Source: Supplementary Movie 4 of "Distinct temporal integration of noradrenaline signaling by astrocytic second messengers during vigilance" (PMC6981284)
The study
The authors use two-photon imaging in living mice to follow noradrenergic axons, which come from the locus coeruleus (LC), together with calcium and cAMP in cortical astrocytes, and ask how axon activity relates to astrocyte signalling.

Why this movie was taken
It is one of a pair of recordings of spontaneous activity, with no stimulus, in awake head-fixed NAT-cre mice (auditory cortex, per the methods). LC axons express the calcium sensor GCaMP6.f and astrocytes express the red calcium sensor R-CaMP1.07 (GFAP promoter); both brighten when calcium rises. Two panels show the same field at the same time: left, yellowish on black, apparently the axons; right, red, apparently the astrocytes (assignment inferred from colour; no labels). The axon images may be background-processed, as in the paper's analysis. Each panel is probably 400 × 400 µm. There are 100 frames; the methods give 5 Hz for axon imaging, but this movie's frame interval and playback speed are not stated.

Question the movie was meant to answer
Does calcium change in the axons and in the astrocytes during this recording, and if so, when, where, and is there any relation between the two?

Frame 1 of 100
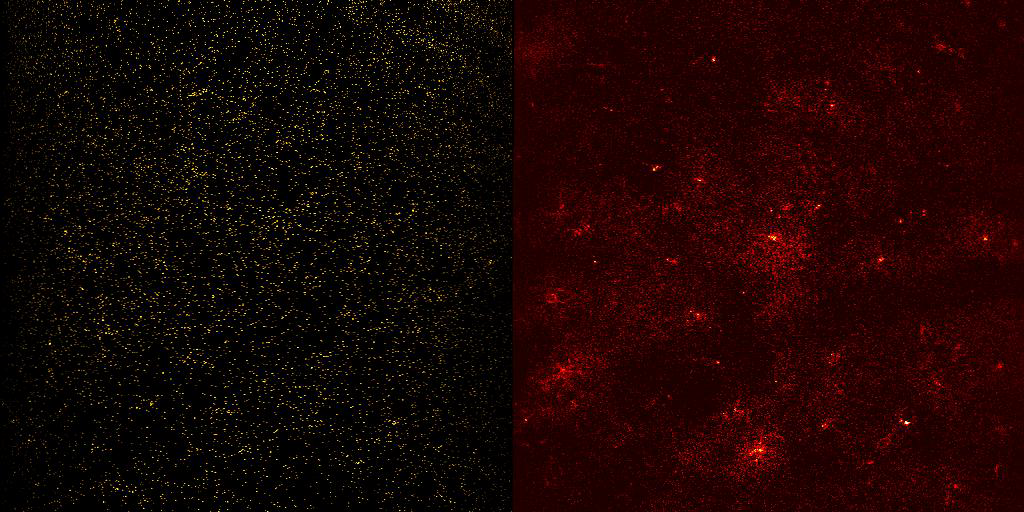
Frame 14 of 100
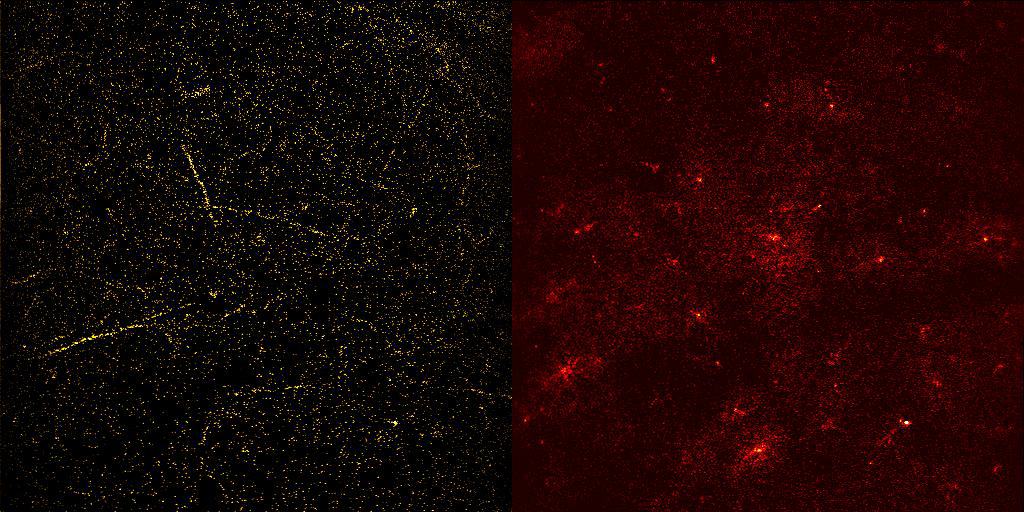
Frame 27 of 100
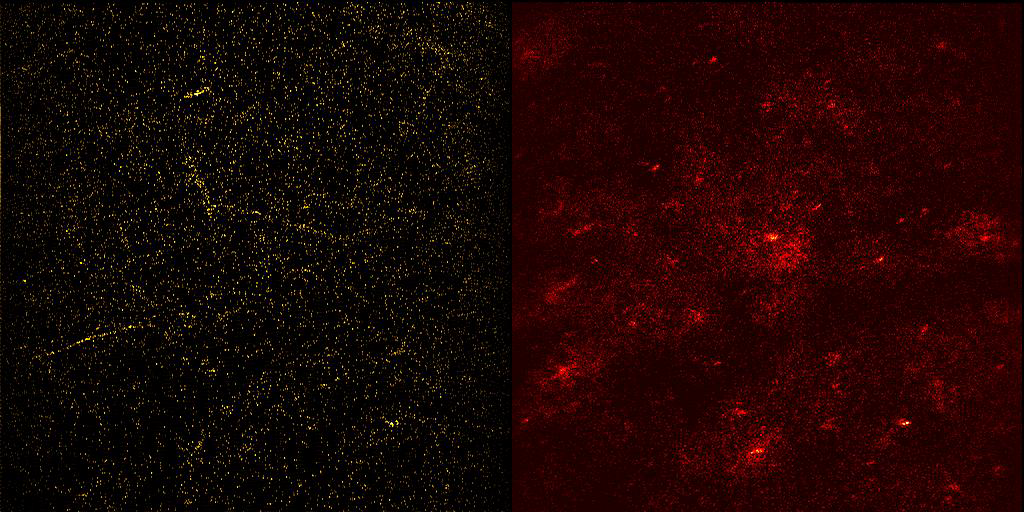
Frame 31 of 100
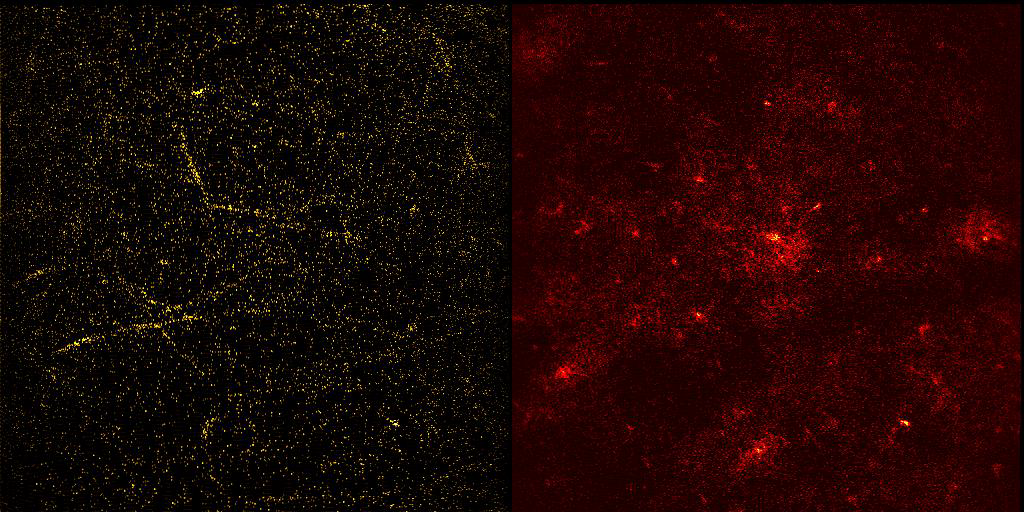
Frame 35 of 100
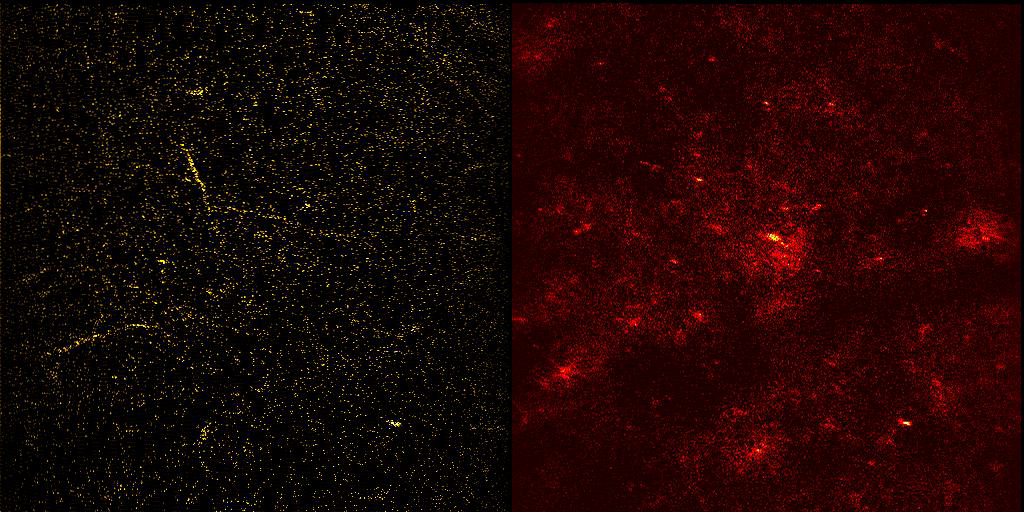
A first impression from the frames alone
One astrocyte core appears to dip while its neighbours rise, then partly recovers. Seen: the core is among the brightest at frames 1-23, looks weaker at about frames 35-60 while fine processes beside it brighten, and looks stronger again from about frames 72-97. Earlier notes called it a non-responder that ended dimmer. A dip with partial recovery would not fit simple bleaching. Inference: the core may have started with raised calcium, emptied its stores and refilled, or calcium may truly fall in the soma while it rises in processes. Axial shift could explain the early part, but the field is described as still after frame 46.

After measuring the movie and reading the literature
Astrocyte core fades towards baseline, no clear dip
One astrocyte cell body started this recording brighter than it was in a second recording of the same field and faded almost to that level, while 46 of 76 bright spots in the field brightened; its apparent dip and recovery was mostly a change in contrast with its surroundings.

What cannot be tested comes first. There is no calcium-insensitive label, nothing before frame 1, and only one cell of interest.

The question is whether a cell body loses calcium while its neighbours gain it, then recovers. In the pixels it fades, with no clear recovery. The registered core falls from 190 in frames 1-12 to 170-176 in frames 35-60 and 155 at the end. Frames 72-97 are dimmer than 35-60, and a decay-plus-haze fit needs no dip, though it finds an artificial 5% dip. Adding a focus term does not change this.

The impression of recovery has a source. The surround brightens in the transient and then dims, so core-to-surround ratio falls and rises again (+0.27, CI 0.14 to 0.38). After subtracting the surround, a rebound of a few units is neither shown nor excluded.

The useful control is Movie 5, the same field (mean-image correlation 0.93), where this core is flat at 147-149. Movie 4 starts 48 haze-subtracted units above it and ends 3 above, without undershoot. The plateau fitted from Movie 4 alone, 148.8+/-2.6, agrees. This core is the only one of 76 blobs that starts more than 15% above Movie 5. General bleaching is unlikely, since 65 of 76 blobs end within 10% of their start. The likeliest account is therefore a cell relaxing from an earlier, unfilmed calcium rise.

Several results pull the other way. Four other blobs also fall more than 5% at frames 35-60, one of them further than this core. All four usable dots begin below their Movie 5 values, so focus is not perfectly matched between the movies. Core shape shifts at frames 29-42. Local axial drift thus remains a rival at about 13%, although core shape returns and core brightness does not.

A process about 23 um away does brighten while the core fades. If it belongs to this cell, soma and process parted company. A thin line points from it towards the core, which suggests but does not prove ownership. Published work already links prior calcium to smaller astrocyte responses and to weaker spread into the soma. This film cannot test that link: across blobs, starting level did not predict a smaller rise.

The source paper classifies weak responders (Fig. 3) and reports soma and process responses with similar time courses (Supp. Fig. 12), but does not show this cell's fading in Fig. 4. What is left is one ordinary-looking relaxation, at most a single example of a known kind.

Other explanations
1. Dip with store refilling, about 5%. Fitted dip term is not negative and the core never undershoots Movie 5. A rebound of a few units is not excluded.
2. The event itself lowers somatic calcium, about 5%. The excess falls 48 to 26 in the first 25 frames, before the transient; nothing shows a faster fall during it.
3. Bleaching, about 2%. 65 of 76 blobs end within 10% of start; this core is flat in Movie 5.
4. Local focus or slow axial drift, about 13%. For: 3 of 4 usable dots dim at frames 25-34 and recover; core shape correlation to Movie 5 drops to 0.88 at frames 29-42; another blob falls more and recovers. Against: shape returns to 0.945 by the end, as at the start (0.954), while brightness does not; and the core does not follow the dots (focus coefficient negative or near zero). I withdraw my earlier statement that focus explains a shoulder at frames 25-46; the regression does not support it.
Separate from these, changing local contrast is the likely reason a recovery was seen (about 85%).

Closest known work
Nearest: PMC11089000 (opened, passages), hippocampal astrocytes: LC-evoked responses shrink with higher prestimulus calcium; at low arousal, spread to the soma is weaker after recent activity; strong stimulation can leave a soma active without its gliapil. Same: soma/process decoupling and a role for prior calcium. Differs: many cells, hippocampus, tested statistically. Left as new: only one cortical example, untested.
PMC7068654 (opened, passages): higher resting calcium goes with smaller transients, incl. in cortex in vivo. Differs: calibrated resting calcium and causal manipulation.
PMC10278990 (not opened, abstract): signals start in processes and reach the soma during locomotion.
PMC8021869 (not opened, abstract): noradrenaline and store-operated entry in olfactory bulb astrocytes.

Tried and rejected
Dip model with injected-dip control (no dip) and with a focus covariate (no dip, focus does not explain the core). Late rebound at three radii and three corrections (only the ratio rebounds). Bleaching and display scaling. In-plane drift. Search for similar cells: 5 of 76 blobs fall >5% at frames 35-60, but no other starts >15% above Movie 5; 0 of 105 fall in Movie 1. Starting level versus rise across blobs: no negative relation, little power with one elevated blob. One of my five dots (y 105, x 108) had no signal and is not counted.

